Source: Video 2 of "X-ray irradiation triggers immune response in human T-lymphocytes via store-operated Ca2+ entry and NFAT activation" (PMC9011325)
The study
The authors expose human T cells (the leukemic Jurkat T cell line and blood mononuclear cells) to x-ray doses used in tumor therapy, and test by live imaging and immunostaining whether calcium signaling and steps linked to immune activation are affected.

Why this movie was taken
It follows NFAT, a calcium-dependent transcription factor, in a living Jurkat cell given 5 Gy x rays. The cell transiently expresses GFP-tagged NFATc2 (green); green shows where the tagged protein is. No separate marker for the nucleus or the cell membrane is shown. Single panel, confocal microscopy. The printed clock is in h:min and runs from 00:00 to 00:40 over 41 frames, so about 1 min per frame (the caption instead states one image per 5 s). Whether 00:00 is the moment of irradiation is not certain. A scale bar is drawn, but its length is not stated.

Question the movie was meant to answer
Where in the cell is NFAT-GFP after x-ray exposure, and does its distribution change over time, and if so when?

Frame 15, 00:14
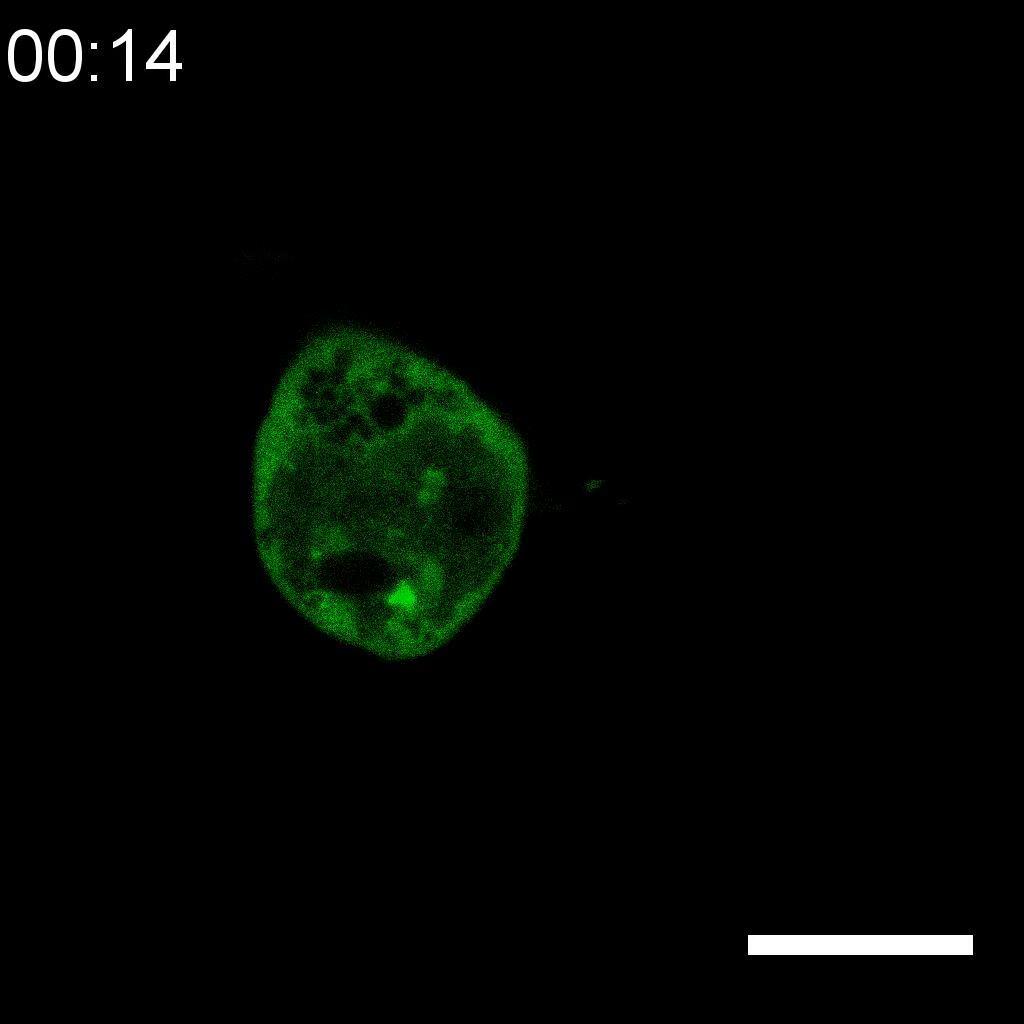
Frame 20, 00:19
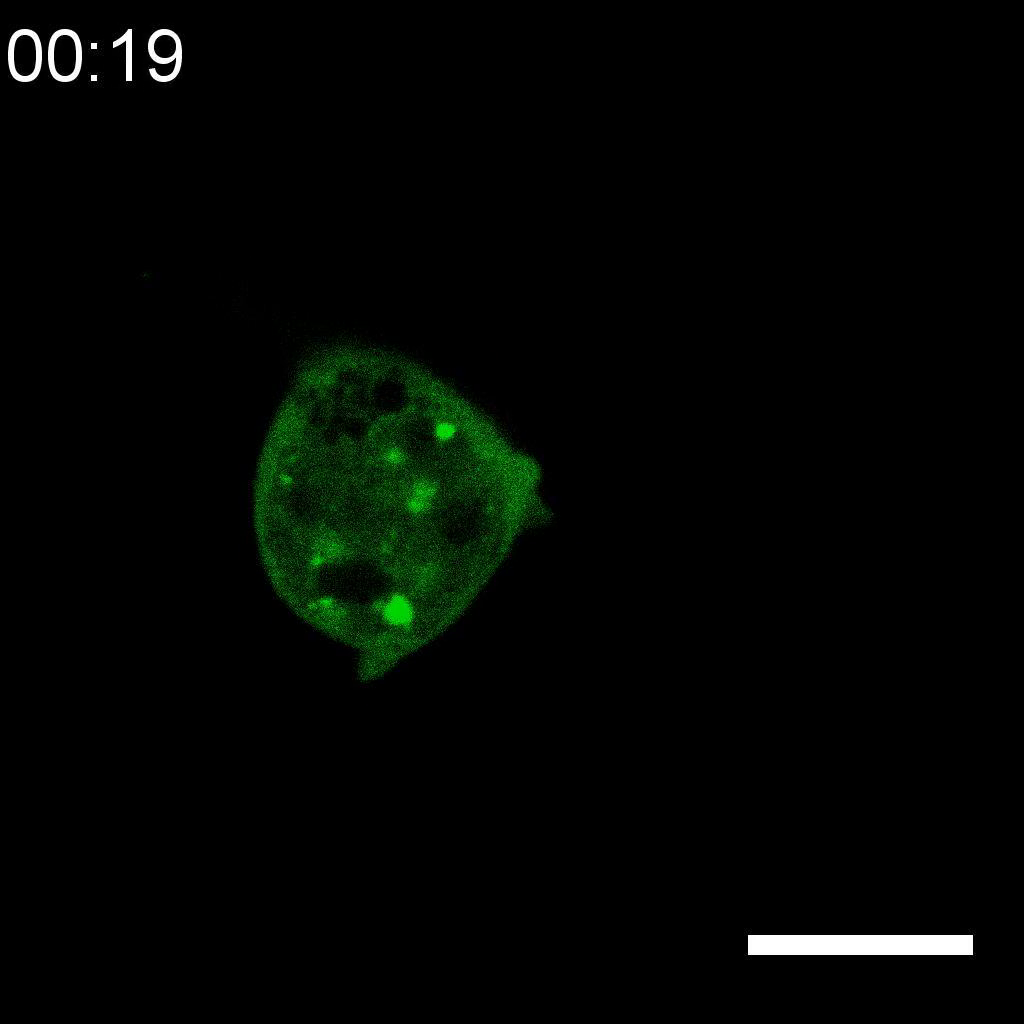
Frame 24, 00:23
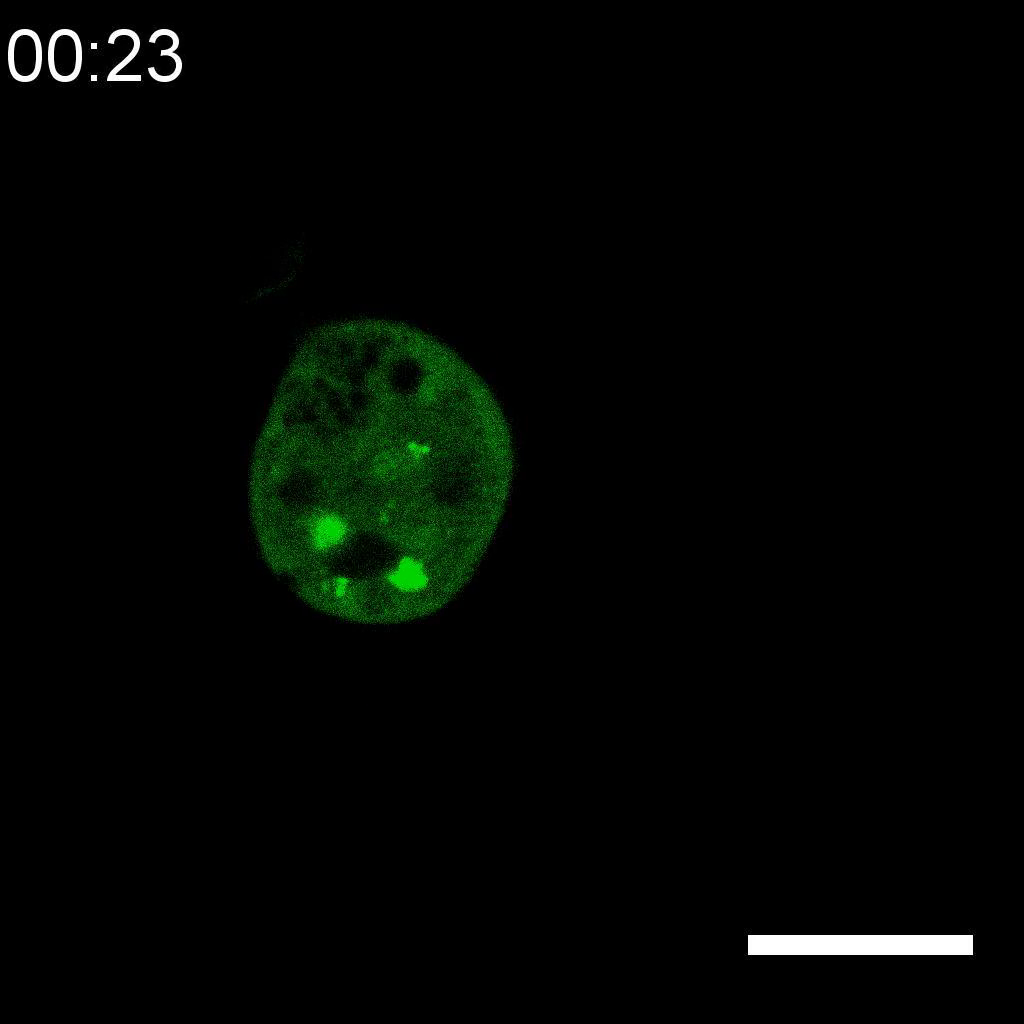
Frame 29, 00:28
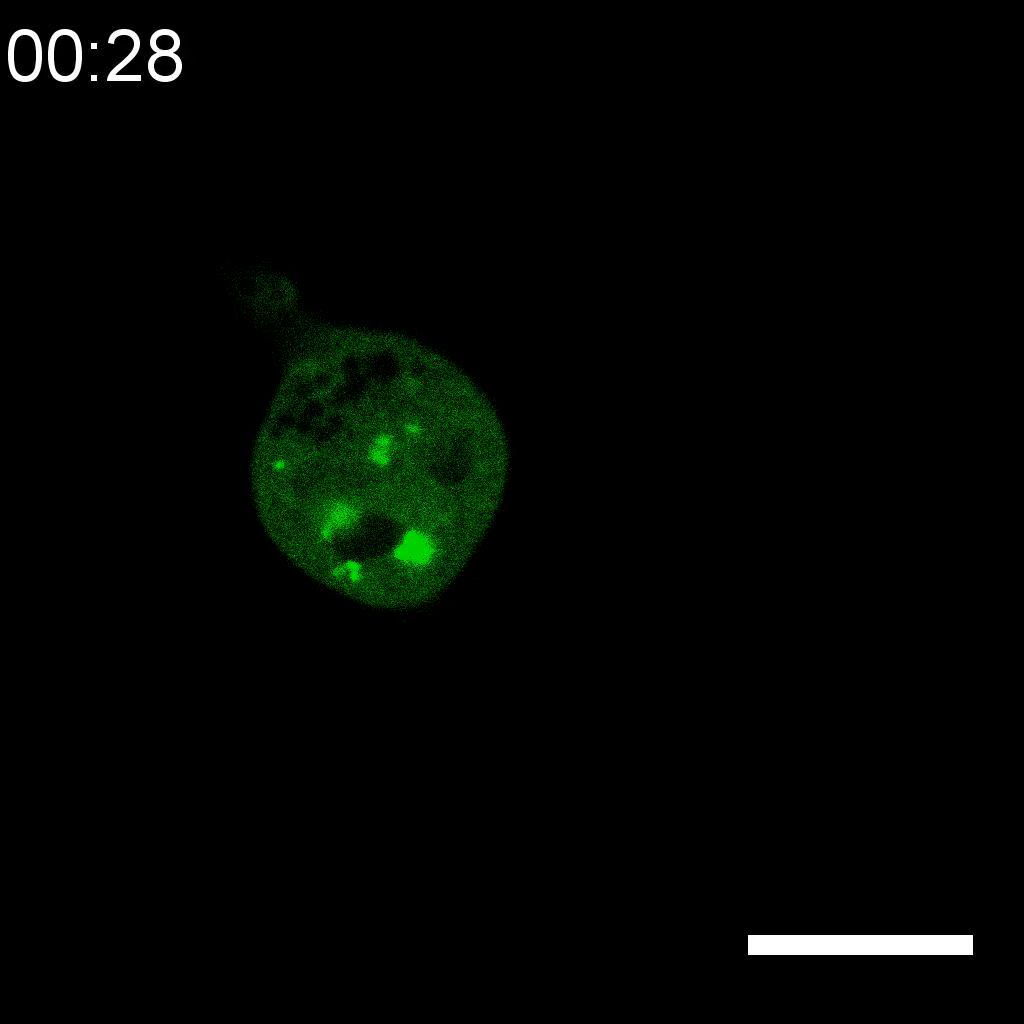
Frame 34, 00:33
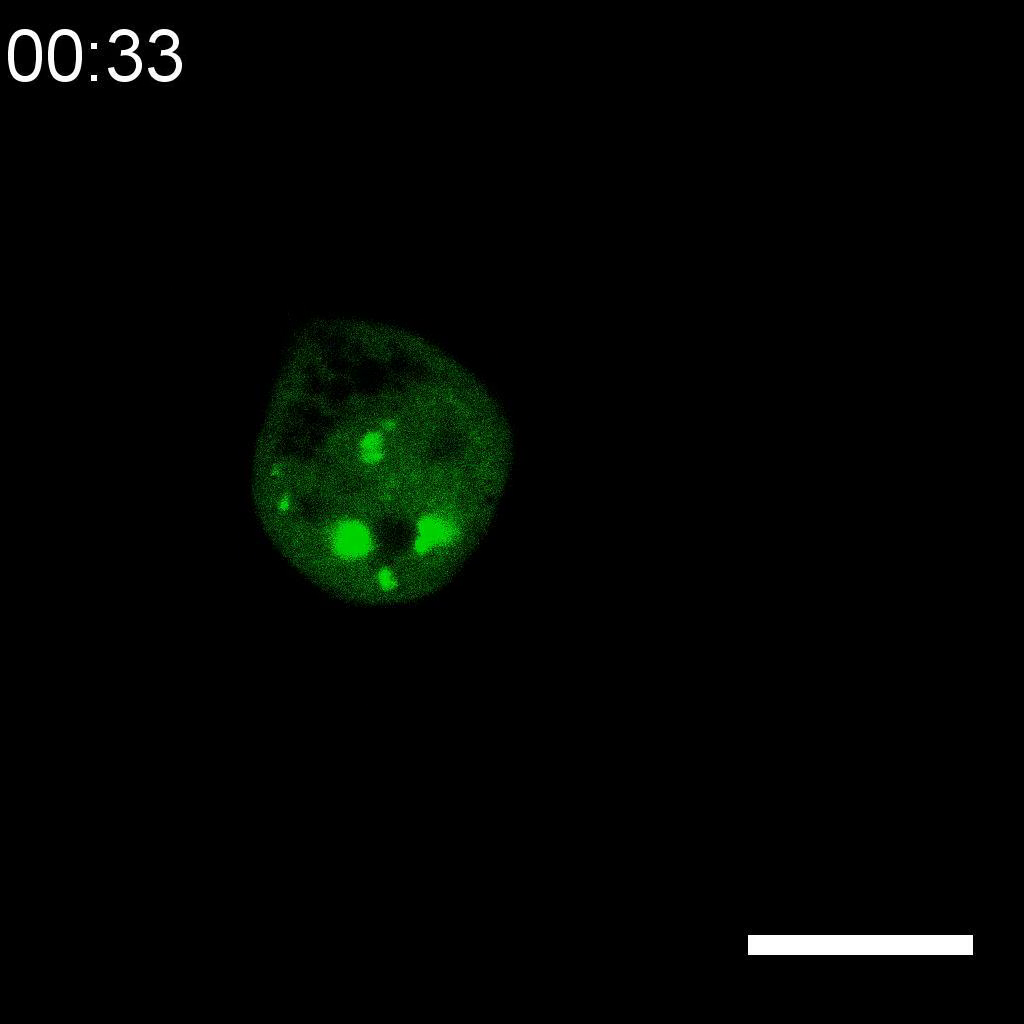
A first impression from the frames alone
NFATc2-GFP builds large, growing foci around one presumed nucleolus as it enters the nucleus. Seen: a compact focus appears at 00:13-00:14, when the nucleoplasm is still dimmer than the rim. By 00:16 several bodies surround the lower dark patch, and by 00:40 two very large, apparently saturated bodies and a smaller one border it. The presumed nucleolus on the opposite side has no comparable body. Known: NFAT binds a GGAA core, and human satellite II/III repeats are rich in GGAA-like motifs. Stressed human cells form nuclear stress bodies on satellite III, and the related factor NFAT5/TonEBP has been linked to satellite III transcription under hyperosmotic stress. Inference: NFATc2 may load onto pericentromeric satellite chromatin beside a nucleolus, which would sequester a large share of the imported factor or mark a stress-body response. Aggregates of overexpressed protein are the main alternative.

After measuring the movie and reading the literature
Tagged NFAT gathers into bright growing lumps
In the one irradiated cell filmed, a fluorescent T-cell activation factor collects into a few bright, growing lumps while it moves into the nucleus, but the first lump forms at a spot that was as bright as cytoplasm beforehand, so it is not even certain that it lies in the nucleus, and a non-irradiated cell in the paper also has small lumps.

One cell in one movie was counted, and the tests that would prove nuclear chromatin foci (DNA, envelope, nucleolar, PML and HSF1 markers, bleaching, a DNA-binding mutant, an untreated NFATc2-GFP movie) cannot be run here. One measurement goes against the claim: before the first body forms, its site reads 102-113, like the adjacent cytoplasmic cleft (98-104), while the nucleoplasm reads 18-27. That body may therefore begin outside the nucleus, in a cleft, unless the nucleus shifted.

What is seen is real. A compact body stands out at frame 14 (00:13), when the nucleoplasm probe is 34 and the rim 81. It keeps nearly the same position relative to the lower dark patch over frames 14-24 and grows from 472 to 1,149 pixels by frame 28 while the dark patch does not grow, so focus drift alone is a poor explanation. By frame 41 four bodies cover 5,014 pixels and hold roughly 30% of the GFP in this plane, a lower bound because of clipping. Part of the late growth is uncertain: the left body doubles between frames 31 and 32 as the dark patch changes shape, and the cell area shrinks.

The first reader's picture is too tidy. Faint spots appear in the upper nuclear area from about frames 4-8, though not in every frame. Bodies form at several places, and there are at least three dark patches.

In the paper's Fig. 7C, 1 of 2 NFATc2-GFP cells, neither irradiated, has foci inside the labelled nucleus although import is blocked by Synta66. Radiation is therefore not required for foci in general; whether those small foci are the same structure is unknown. In the source image for Fig. 7A, 0 of 6 irradiated cells stained for endogenous NFATc2 have giant bodies. The text passages found do not discuss foci.

The best-supported reading is ordinary: tagged, transiently expressed NFATc2 gathers in condensates, nuclear bodies or aggregates (about 50%). Perinuclear cytoplasmic bodies come next (about 30%). Satellite chromatin has little support (about 8%). The nearest opened papers report NFATc1 in PML bodies and NFATc2 nuclear anchorage in Jurkat cells by citation (PMC9050899), and live filling of nuclear bodies by YFP-CBP (PMC2824845). What is left as new is a time course in one cell. A DNA stain and bleaching in the same cell, with and without radiation, would decide.

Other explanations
(a) Cytoplasmic or perinuclear bodies in a cleft of the nucleus (aggregate, vesicle, autophagic). For: first site at 102-113 versus nucleoplasm 18-27 before the body forms; bright spots at the c/n border in the Tg cell of Fig. 7C; many vacuoles. Against: other bodies arise in the upper nuclear area; foci inside the labelled nucleus in Fig. 7C. About 30%.
(b) Loading on satellite II/III or other perinucleolar chromatin, including stress bodies. For: fixed offset from the dark patch for 10 min. Against: first site not dim nucleoplasm; bodies elsewhere; foci without radiation; no paper found linking NFATc2 to satellite DNA. About 8%.
(c) Focus, rotation or clipping alone. For: jump at frames 31-32 and shrinking cell area. Against: smooth growth of the right body while the dark patch does not grow. About 8% as the sole cause; contributes to late growth.
(d) DNA-damage bodies. For: irradiated cell. Against: few, large and late bodies; foci in a non-irradiated cell. About 3%.

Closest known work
Nearest opened: PMC9050899 (opened at passages). It states that SUMOylated NFATc1/C moves to PML nuclear bodies and that SUMOylation of NFATc2 at Lys897 causes nuclear anchorage in Jurkat cells. Same: NFAT family; Jurkat for the second statement. Differs: secondary citation, no live growth; primary papers not opened.
PMC2824845 (opened): YFP-CBP, first diffuse and excluded from nucleoli, gradually fills nuclear bodies live over 4 h. Same: tagged regulator filling bodies. Differs: protein, cell, time scale, known nuclear location.
PMC3464794 (opened at passages): review, NFATc2 SUMO sites; no bodies in the passages.
PMC7889540 (opened): HSF1 on pericentric DNA; no match for NFAT, TonEBP or Jurkat.
PMC3895734 and PMC3482241, opened: no nuclear foci passages found.
PMC3704536 (abstract only): HSF1 stress bodies on satellite III.
Left as new: only the live time course of NFATc2-GFP bodies in one cell.

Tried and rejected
Local-median and top-hat segmentations pick up the cytoplasmic rim in early frames and are not used for GFP fractions; the threshold in a check is. In frames 8-13 that threshold also gives 0-181 px at the first-body site from cleft brightness alone, so frame 14 is a clear step but not a start from zero. Scale bar search failed: sizes stay in pixels. Dark-patch tracking after frame 31 may change patch. Late dark-patch boxes overlapped background or bodies. Concentration dependence could not be separated from time. PMC2275125 unavailable; PMC7145421 opened under a wrong id and irrelevant.

